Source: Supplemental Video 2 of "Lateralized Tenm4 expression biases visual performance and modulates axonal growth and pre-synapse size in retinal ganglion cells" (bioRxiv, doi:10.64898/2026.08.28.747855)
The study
The authors study the synaptic adhesion molecule Teneurin-4 (Tenm4) in the zebrafish visual system. They compare wild-type larvae with tenm4 CRISPR knock-out larvae, looking at retinal ganglion cell (RGC) axons, their presynaptic sites, visual responses and behaviour.

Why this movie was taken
It is one of two live recordings (Videos S1 and S2) of RGC axons in the optic tectum of living larvae from 3 to 3.5 days post fertilization. RGCs were sparsely labelled by co-injecting ath5:Gal4 with UAS:Syn-GFP and UAS:DsRedx plasmids. DsRedx fills the axon arbor; synaptophysin-GFP marks presynaptic puncta. In the frames DsRedx is probably magenta and synaptophysin-GFP probably cyan, with overlap white; no colour key is given. Single panel, confocal. The methods give 10 min intervals over 10 h, which fits the 60 frames, but no clock or scale bar is visible in the two frames supplied. The caption gives no genotype: by order this may be the tenm4 knock-out, with Video 1 wild type, but that is unsure.

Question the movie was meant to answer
How do the branches and presynaptic puncta of a single RGC axon behave over time in the tectum?

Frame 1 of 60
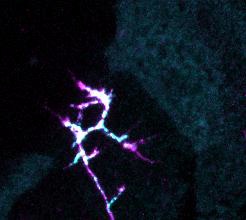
A retinal ganglion cell in the eye has sent its axon into the optic tectum, where it is building the arbor that will pass visual signals to tectal neurons. Only this axon carries the sparse label. DsRedx fills its cytoplasm, while synaptophysin-GFP rides on synaptic vesicles, so its clusters report presynaptic sites or vesicle packets in transit, not proven synapses. In earlier work on zebrafish and frog tectum, such axons grow by trial and error: they extend many short branches, assemble presynaptic sites on some, and retract most that lack them. The recording tests how branches and vesicle clusters turn over together; Tenm4, a synaptic adhesion protein, could influence which contacts last, but this fish's genotype is not stated.

At about 3 dpf the arbor is young but already branched. A slender trunk with one lower side branch gives rise to several short branches farther along. Synaptophysin-GFP is concentrated at branch points and along the main branches, so vesicle material already reaches deep into the arbor, though the brightest regions are too saturated to separate single puncta. Several tips are richer in DsRedx and taper into fine filopodia, which suggests exploratory ends that hold few vesicles. Whether they are growing or retracting cannot be told from one frame.

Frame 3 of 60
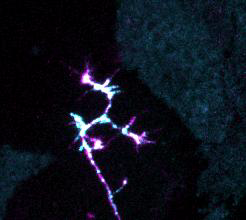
The axon remodels its arbor on both sides of the balance within about 20 minutes, if the stated 10 min interval applies, while the trunk and main forks persist. The inner side branch of the far arbor withdraws first: only a thin strand with a few synaptophysin-GFP puncta remains at frame 2, then a faint trace. Because that branch carried vesicle clusters, their presence alone did not protect it; they may have been transport packets or immature sites.

Elsewhere the axon explores. On the branch that ended in a long filopodium, the filopodium is lost, the DsRedx-rich tip spreads like a growth cone, and synaptophysin-GFP then appears in the shaft just behind it, probably by vesicle delivery. A DsRedx-rich twig now projects from the vesicle cluster there, which fits earlier tectal work showing that branches often start at presynaptic sites. The short branch on the upper trunk also swells and sprouts filopodia, whereas the lower side branch stays in place.

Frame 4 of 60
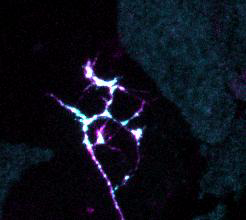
The axon shifts toward extension in this single interval, and vesicle material follows the new growth. The DsRedx-rich twig that arose at a vesicle cluster roughly doubles in length and now carries a synaptophysin-GFP punctum partway along. It has therefore outlasted its first appearance, strengthening the case that branches can start at vesicle-rich sites. The outward branch near the main fork also sends a thin process well past its old tip.

The neighbouring growth cone behaves differently: it loses its spread filopodia and becomes a compact, synaptophysin-GFP-rich swelling. This probably reflects a pause with vesicle accumulation, though it does not prove a synapse. A fine strand now runs between this swelling and the previously quiet lower side branch, whose bulb gains synaptophysin-GFP. One or both ends probably extended; they may touch, or merely overlap in projection. The upper-trunk branch keeps probing with DsRedx-rich filopodia, while the trunk and main forks persist.

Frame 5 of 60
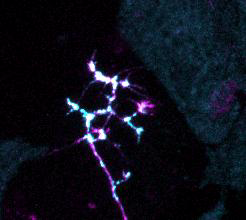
The axon now swaps which tips explore. The twig that arose at a vesicle cluster opens into a broad, DsRedx-rich growth cone with splayed filopodia, while synaptophysin-GFP stays mostly in its shaft and base. Its leading edge is probably driven by actin, with vesicles lagging behind. A new long, thin DsRedx-rich process also leaves the upper trunk on its outer side, from a site already rich in synaptophysin-GFP, which again fits branch initiation at vesicle clusters.

Other exploration fails. The outward branch near the main fork loses its thin extension and is left with a shorter, synaptophysin-GFP-rich end, so vesicle material may be concentrated there by retraction rather than by new synapse assembly. The strand between the compact swelling and the lower side branch disappears, leaving separate stubs, both with synaptophysin-GFP. Any contact was therefore transient; sister-branch repulsion or ordinary filopodial turnover could explain this. The trunk and main forks persist.

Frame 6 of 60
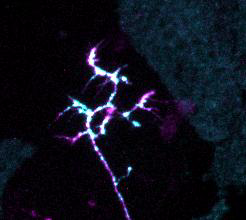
The axon turns several thin probes into thicker branches. The broad growth cone on the vesicle-cluster twig resolves into a fork: a stout DsRedx-rich arm and a thinner one, with synaptophysin-GFP now at their junction. The cone therefore probably split, and vesicle material moved up into territory that was almost purely exploratory one interval ago. On the upper trunk, the inner branch elongates along the path of its earlier fine filopodium until its DsRedx-rich tip meets, or overlaps in projection, the main arbor. The outer process shortens but thickens. In other neurons such thickening follows microtubule entry, which this movie cannot show.

Vesicle material does not always lag: the outward branch near the main fork sends out a new side process already dotted with synaptophysin-GFP. Meanwhile, the compact swelling next to the forked twig loses its end stub and sits on a barely visible neck, and the small branch at the far arbor sheds its long filopodia. Both stay rich in synaptophysin-GFP, so they could be retracting or only pausing.

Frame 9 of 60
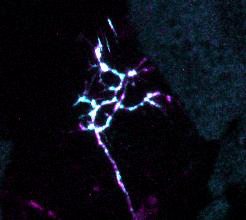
The axon now settles several open trials, withdrawing two vesicle-rich branches while consolidating others. The compact swelling beside the forked twig is gone by frame 7, so it was retracting. The lower side branch shortens and then vanishes, leaving a brighter synaptophysin-GFP patch on the trunk near its former base. Its vesicle material was probably drawn back into the trunk, again showing that vesicle clusters alone do not stabilise a branch.

The forked twig survives: synaptophysin-GFP spreads along its shaft and into both arms, leaving DsRedx-rich ends. The upper trunk's inner branch grows past the main arbor toward the far arbor, its base now filled with synaptophysin-GFP; whether it contacts the arbor as it crosses is unclear. The far arbor's small branch was only pausing, because its swelling now sends out two DsRedx-rich tips. The upper trunk's outer process shortens and curls. Detached parallel streaks beyond the arbor are probably motion during scanning, not new branches.

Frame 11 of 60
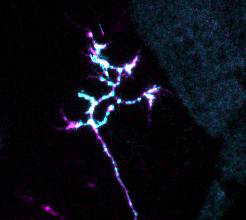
The axon now withdraws its longest recent extension and reinvests elsewhere. The upper trunk's inner branch, which had grown across the main arbor toward the far arbor, pulls back to just past the crossing by frame 10. By frame 11 it ends short of the arbor in a synaptophysin-GFP-rich bulb. Any contact there did not hold it, and the bulb probably collects vesicle material during retraction. The withdrawal also shows that the forked twig does not depend on this branch, since it stays with the main arbor.

The upper trunk's outer process reverses its earlier shortening: it uncurls, lengthens and forms a DsRedx-rich growth cone with two long filopodia, while synaptophysin-GFP fills the shaft behind. The forked twig persists, its shaft beaded with puncta, as one arm sends out a long filopodium. The outward branch near the main fork loses its fine processes and becomes blunt, probably pausing. At the far end, a DsRedx-rich tip extends, although jagged scanning motion obscures nearby puncta.

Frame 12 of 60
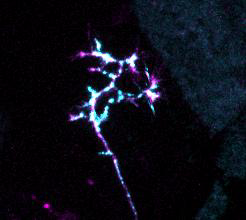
The axon keeps rotating exploration among its branches within one interval. The outward branch near the main fork, which had gone blunt, shortens by roughly half while staying full of synaptophysin-GFP, so it is retracting for now; whether it will be lost is open. The upper trunk's outer process loses its long filopodia, and synaptophysin-GFP reaches closer to its tip. The inner branch's bulb stays near the arbor, joined by a very faint neck, so its withdrawal has probably stalled.

New probing appears elsewhere. The forked twig's arms end in spread, DsRedx-rich tips (the oblique streaks there are probably scan motion), and its beaded shaft sends out a thin DsRedx-rich offshoot beside vesicle clusters. The far arbor extends DsRedx-rich tips on several branches. The lower trunk also bears a short side process dotted with synaptophysin-GFP, probably from a vesicle-rich site. It lies nearer the arbor than the lower side branch that withdrew earlier, so it is a new site rather than a regrowth; its persistence will show whether it is a lasting branch.

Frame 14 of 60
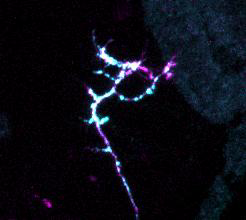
The axon now concentrates its growth on one arm of the forked twig and withdraws both upper-trunk branches. At the fork, one arm pushes outward as a DsRedx-rich growth cone and then divides into new tips. The other shrinks to a synaptophysin-GFP bulb, then to a cluster on the shaft. The shaft's thin offshoot has gone, but its string of puncta remains, marking possible presynaptic sites on a lengthening branch.

The inner upper-trunk branch resumes retraction and ends as a vesicle-rich stub, so its earlier stall was brief. The outer process also loses its growth cone and shortens. The outward branch near the main fork stays short but regrows a DsRedx-rich tip, so its shortening has turned back into exploration.

The far arbor sends a DsRedx-rich process to the forked twig, where it touches or only overlaps in projection, while its opposite side swaps thick tips for filopodia. The lower-trunk side process persists and lengthens, with vesicle material mainly at its base.

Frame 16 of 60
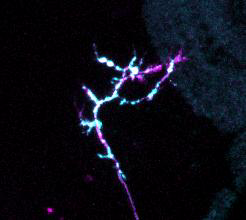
The axon now completes one withdrawal while renewing growth at nearby sites. The upper trunk's inner stub shrinks to a synaptophysin-GFP-rich bump, but the outer process regrows as a forked, vesicle-filled branch with DsRedx-rich filopodia. Its earlier shortening was therefore another pause.

The forked twig drops one of its new tips and extends the other as a splayed, DsRedx-rich growth cone, with synaptophysin-GFP close behind. The far arbor's process beside it thins to a strand, then a thick DsRedx-rich process projects toward the twig along a different path. The twig advances throughout, so it did not need a stable contact there.

Elsewhere, the outward branch near the main fork sprouts filopodia, loses them and ends longer, with synaptophysin-GFP along its shaft. A beaded branch nearer the far arbor shrinks to a stub despite its puncta. Opposite the forked twig, the far arbor narrows between large vesicle-rich swellings, possibly forming en passant presynaptic sites. The lower-trunk process shortens as its vesicle signal spreads outward.

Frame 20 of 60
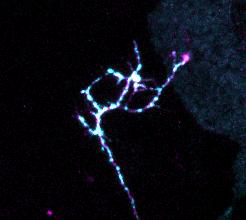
The axon turns from broad exploration toward thin, beaded branches, with synaptophysin-GFP filling territory that growth cones opened. The outward branch near the main fork splits, and one DsRedx-rich arm arcs toward the far arbor's swollen branch. By frame 20 that cone has become a thin strand dotted with puncta, so vesicle material followed within about one interval. The two branches nearly meet or overlap in projection. The swollen branch shortened meanwhile and its large swellings rearranged, which weakens my en passant reading.

The forked twig's growth cone collapses into rounded DsRedx-rich ends, a probable pause, while its shaft's large clusters give way to smaller, more evenly spaced puncta, perhaps by splitting and redistribution. The far arbor's thick process shrinks, then a thin beaded strand reaches the twig beside a punctum; contact is unproven. Another far-arbor tip lengthens as a beaded branch.

The lower-trunk process shrinks to a vesicle-rich bump at frame 17, puts out a short spur from the same spot at frame 18 and is gone by frame 19, so even a repeated attempt there did not last. Puncta now line the trunk, in transit or at new sites.

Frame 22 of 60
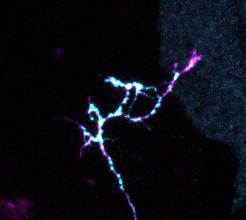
The axon cancels two of its recent beaded extensions and restarts growth at paused tips. The far arbor's newly lengthened beaded branch shrinks to a stub and then disappears into the vesicle-rich junction. The outward branch's arm pulls back from the swollen branch, and by frame 22 the outward branch is a short, hooked, synaptophysin-GFP-rich end. Beading therefore did not mark either extension as stable. Their vesicle material may be returning to the parent branches, and any contact at the near-meeting did not last.

The forked twig's pause ends as its compact tip reopens into a DsRedx-rich growth cone and advances. Its shaft also sends out a fine filopodium that is mostly lost one interval later. The upper trunk's outer process compacts, then forks into DsRedx-rich tips, one trailing a long filopodium.

Between the far arbor and the twig, thin strands persist, some dotted with synaptophysin-GFP. They might be held by contacts, but overlap in projection remains possible.

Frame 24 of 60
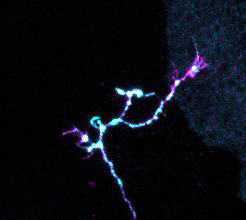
The axon now prunes the fine links inside its arbor and keeps exploring at the periphery. Of the thin strands between the far arbor and the forked twig, only a short synaptophysin-GFP-bearing process clearly remains after one interval. By frame 24 it has at most a faint trace toward the twig, so most of these strands were not held by lasting contacts, even where they bore puncta. The far arbor's opposite arm also shortens by about half, staying vesicle-rich.

The twig's growth cone spreads into a DsRedx-rich fan with a long filopodium but barely advances, while synaptophysin-GFP enters its centre. Vesicle material is therefore reaching a tip that is still exploring, rather than marking a finished contact. The outward branch loses its filopodium and curls its vesicle-filled hook into a ring, probably a paused tip turning back on itself. The upper trunk's outer process gathers vesicle material into one bright swelling behind DsRedx-rich tips, as its other arm thins.

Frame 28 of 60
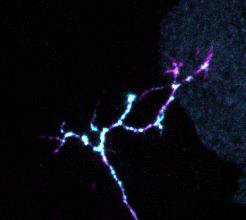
The axon now shifts its growth to the forked twig and the upper trunk while pruning the far arbor. The far arbor's branch loses one vesicle-rich arm by frame 26 and then the other, leaving a stalk with a synaptophysin-GFP bulb. Even these large, long-held clusters did not stabilise the arms, and their material probably drew back into the stalk.

The twig builds a second growth cone from a vesicle cluster on its shaft: a faint DsRedx-rich tuft becomes a branched tip by frame 28, again fitting initiation at presynaptic material. From the same site, a thin process arcs toward the far arbor's bulb but ends short of it, so this link is growing from the twig side. A side branch at the twig's bend appears, then shortens as it gains synaptophysin-GFP.

The upper trunk's outer process drops its weaker arm, lengthens, and splits into several tips, with vesicle material reaching the fork. The outward branch's ring opens within one interval into a stub, which later sends out a DsRedx-rich filopodium.

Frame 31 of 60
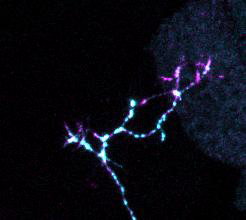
The axon keeps its thin link toward the far arbor and carries vesicle material farther into the forked twig, while pulling in branches near the trunk. The twig's arcing process persists through every interval and now ends in a DsRedx-rich swelling beside the far arbor's vesicle-rich bulb. It has outlasted most earlier links, but a small gap remains, so contact is unproven. The twig's second growth cone grows into a slender branch with synaptophysin-GFP in its shaft, and the main cone divides into several tips with vesicle material near one end.

At the twig's bend, the side branch extends for two intervals, carrying a synaptophysin-GFP cluster outward, then loses its DsRedx-rich tip and shortens to a vesicle-rich stub. Vesicles there probably entered before the branch was stable. The upper trunk's outer process loses its long filopodium and contracts, then sprouts new filopodia from its vesicle-rich end. The outward branch also shortens, while a thin process appears on the trunk near the main fork.

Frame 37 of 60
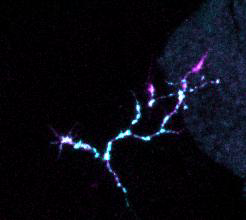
The axon now turns its link away from the far arbor and moves its leading growth to different tips. The link's DsRedx-rich swelling sends a thin extension toward the far arbor's bulb at frame 33, then draws back and gains synaptophysin-GFP. From frame 35 it sprouts a DsRedx-rich tip pointing away, which becomes a growth cone. Any contact did not hold; sister-branch repulsion is possible, but the link itself survives and becomes beaded. The far arbor's bulb later lengthens and sends out a filopodium.

On the forked twig, the main cone loses its splayed tips and becomes a beaded branch, while the second branch concentrates DsRedx in one stout cone. A new process at their vesicle-rich junction extends, spreads and largely withdraws by frame 36.

The outward branch shrinks to a few synaptophysin-GFP puncta and is absorbed into the arbor by frame 36, leaving a vesicle-filled bend where it had been attached. The bend's stub on the twig also disappears, yet a thin process leaves that region by frame 37, consistent with reuse of a vesicle-rich site. The upper trunk's outer process advances as a star-shaped cone, with vesicle material in its centre.

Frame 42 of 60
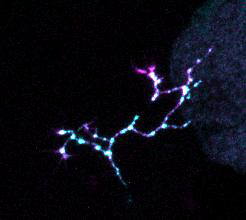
The axon now turns exploratory growth cones into beaded branches, while older vesicle-rich branches shrink. The upper trunk's star-shaped cone splits into DsRedx-rich arms over two to three intervals, and synaptophysin-GFP then moves into two of them, leaving DsRedx at their ends. The outward branch restarts: from the vesicle-rich bend where it was absorbed, a stub appears at frame 39, then a faint strand that becomes a beaded process by frame 42. Its base lies about as far along the arbor from the far arbor's base as the old one did, so the site was probably reused after about three intervals. The process approaches one of the new arms, but contact or overlap cannot be separated.

On the forked twig, the second branch's stout cone thins into a string of puncta, while the former main cone's beaded branch shortens to a stub. The link's cone keeps advancing away from the far arbor as vesicle material fills its shaft, so turning away opened lasting growth. The far arbor's own branch loses its filopodium and shortens by more than half despite its puncta. The bend's thin process survives and gains synaptophysin-GFP at its tip, strengthening the case that this site was reused.

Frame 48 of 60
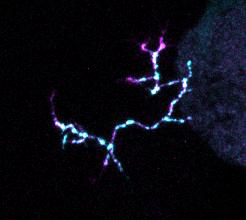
The axon now commits most new growth to the link that turned away from the far arbor, while clearing older stubs. The link's cone reorganises its tips, then forks by frame 46, and synaptophysin-GFP follows up the shaft to the fork. From frame 45 a DsRedx-rich side process leaves this shaft; its inner half carries vesicle clusters by frame 48. A process from the link's original bulb and a fine filopodium opposite the new branch both withdraw, so only some trials gain lasting form.

The far arbor's stub vanishes within one interval, by frame 43, leaving a bright vesicle cluster on the arc of arbor where it was attached. The restarted outward branch shrinks back into its bend by frame 46, so any contact it made did not hold it. The twig's second branch also shortens to a synaptophysin-GFP-rich end despite its puncta, whereas the bend's process persists.

The outer process reshuffles its arms. The one nearest the outward branch thins and disappears by frame 48 despite its puncta, another persists as a short beaded branch, and the leading arm draws out into a long DsRedx-rich tip. A new DsRedx-rich side branch leaves the shaft at frame 45 and fills with vesicle material by frame 48. A DsRedx-rich process also grows near the main fork, where the outer process joins the trunk, gaining puncta by frame 48.

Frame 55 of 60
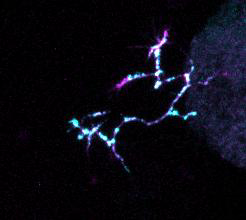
The axon now lets sister tips compete, keeping one and pruning the others. At the link's fork, the inner arm first forms a DsRedx-rich growth cone at frame 49. By frame 51 the other arm leads, while the first is a synaptophysin-GFP-rich stub that then shrinks. The link's side branch loses a long, faint filopodium within one interval, then lengthens and bends with a stout DsRedx-rich tip as vesicle clusters follow along its shaft.

The new process near the main fork withdraws by frame 51, leaving vesicle material at its base, so its puncta had not secured it. The outer process also loses its long leading tip, but a DsRedx-rich sprout from its shaft becomes a beaded strand toward the main arbor; its dim neck leaves the connection uncertain.

A small vesicle-bearing stub on the twig grows from frame 51 into a long, beaded process with a DsRedx-rich tip. The bend's process persists, briefly branching before one hooked, vesicle-rich branch remains.

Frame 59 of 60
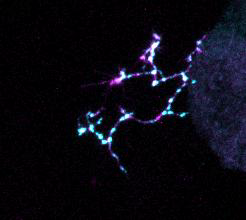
The axon now trades one twig process for its neighbour and renews growth on the link's side branch. The long, beaded process that grew from frame 51 shrinks from frame 56 and leaves about one synaptophysin-GFP punctum near its base, so its puncta had not secured it. The short process beside it lengthens throughout and becomes beaded, with DsRedx-rich swellings and tip. The two may compete for shared material, but this is a guess.

The far arbor's old base becomes active again. The vesicle cluster left there when the last stub vanished by frame 43 puts out a faint process at frame 57, about two and a half hours after that stub was last seen, and the process carries synaptophysin-GFP by frame 59. The cluster stayed in place throughout, so this looks like delayed reuse of a retained site.

The link's leading arm spreads into a cone, then compacts as vesicle material fills it, probably pausing. Its side branch shortens, then sends out a long DsRedx-rich filopodium, while a vesicle-rich swelling behind the tip sprouts a stub. The outer process bursts into filopodia at frame 56, then contracts to vesicle-rich ends. Fine strands join its formerly detached beaded strand, supporting a true connection. The bend's branch persists, thinner and straighter.

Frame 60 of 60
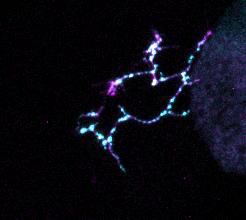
The axon ends the recording still exploring, with new growth at several tips. The link's side branch loses its stub and most of its long filopodium, while its tip turns toward the main arbor and broadens into a DsRedx-rich growth cone. Synaptophysin-GFP now beads the shaft behind, again probably by vesicle delivery. The leading arm draws its DsRedx-rich swelling into a vesicle-rich mass but sends out a fine filopodium, so it is compacting rather than quiet.

The surviving twig process extends a thicker DsRedx-rich tip, with puncta trailing. Beside it, the withdrawn process's lone punctum gives way to a thin new DsRedx-rich process, suggesting that its vesicle-rich site is reused and weakening my idea of competition. The process at the far arbor's old base persists and becomes beaded. The outer process keeps one arcing strand to its beaded branch and loses the inner one, further supporting a true connection; that branch's DsRedx-rich tip now points toward the link's growth cone across a small gap.

Across the recording, the trunk outlasted most side branches. Many branches began at vesicle clusters, and many that carried clusters were lost. Clusters line about half of the arbor's length, however, so some of the starts beside them would be expected by chance. Without genotype or a comparison, nothing here can be attributed to Tenm4.

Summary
A retinal ganglion cell builds its tectal arbor by extending many trial branches, supplying them with vesicle material and withdrawing most. DsRedx shows the arbor; synaptophysin-GFP marks vesicle clusters, which may be presynaptic sites or material in transit. Times assume 10 min intervals.

At the start, vesicle material crowds the forks and the far arbor. Over the first 80 min (frames 1–9), several branches withdraw, including vesicle-rich ones, while a twig forks and survives. By about 3 h (frame 20), beaded branches occupy territory opened by DsRedx-rich growth cones. From about 4 to 6 h (frames 24–37), the far arbor is pruned while the twig branches, and its link turns away from the far arbor. The far arbor's last stub vanishes at about 7 h (frame 43), but a short process regrows from its base late in the recording (frames 57–60). By 9 h 50 min (frame 60), twig-derived branches make up most of the arbor and still bear exploratory tips. The trunk's junction with the outer process and the twig's shaft persist; the outward branch that formed the early main fork does not. The lower trunk fades from view, probably through drift in depth.

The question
The movie answers this partly. Branches extend, pause, fork and retract within one to a few intervals, while a smaller scaffold persists (frames 1, 9, 20, 37 and 60). Vesicle clusters usually follow growth cones into new shafts (frames 16–20, 42–48 and 60), and new branches often emerge beside clusters (frames 3–5 and 24–28). That second link is weak on its own, because clusters line about half of the arbor's length. Many punctate branches vanish (frames 7–9, 20–22 and 55–59), so puncta do not guarantee survival. This fits fly motoneurons, where similar presynaptic accumulations in growing arbors do not appear to be release sites (PMC5869020). Saturation, projection and drift prevent reliable tracking of individual puncta, and no postsynaptic marker confirms synapses. One axon of unstated genotype cannot show what Tenm4 does, and the companion recording is also a single axon, with streaked puncta that do not allow a matched comparison.

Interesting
1. The axon moves its arbor's weight from the far arbor to descendants of one early twig. In projection, the twig rises from about a quarter of the arbor's length at frame 3 to over half at frame 28 and about 70% at frame 60, while the far arbor falls from about a third at frame 20 to under a tenth at frame 28. This could reflect competition for material or better local targets. The shift is clear; its cause is unknown. Tracing more axons in 3D, then laser-ablating either subtree, would test whether one limits the other.

2. Vesicle-rich sites can launch branches after earlier ones withdraw: at the twig's bend (frames 31–42), at the outward branch's base about three intervals after it was absorbed (frames 36–42), and at the far arbor's base, where a cluster stayed in place for about two and a half hours before a process regrew (frames 42–60). They may retain cytoskeletal or adhesive machinery; in frog retinal axons, RNA granules dock at sites of branch emergence that resemble presynaptic puncta (PMC5563073). My confidence is good for the far arbor's base and moderate for the others, because nearby sites could be confused. Imaging an active-zone marker with actin or microtubule reporters, against matched random sites, would test this.

3. The twig's link stops near the far arbor, then grows away (frames 31–37), and several earlier sister strands also fail. Self-avoidance is possible but weakly supported, since projection hides true contact. Higher-resolution 3D imaging with single-cell loss of clustered protocadherins or Dscam would test it.

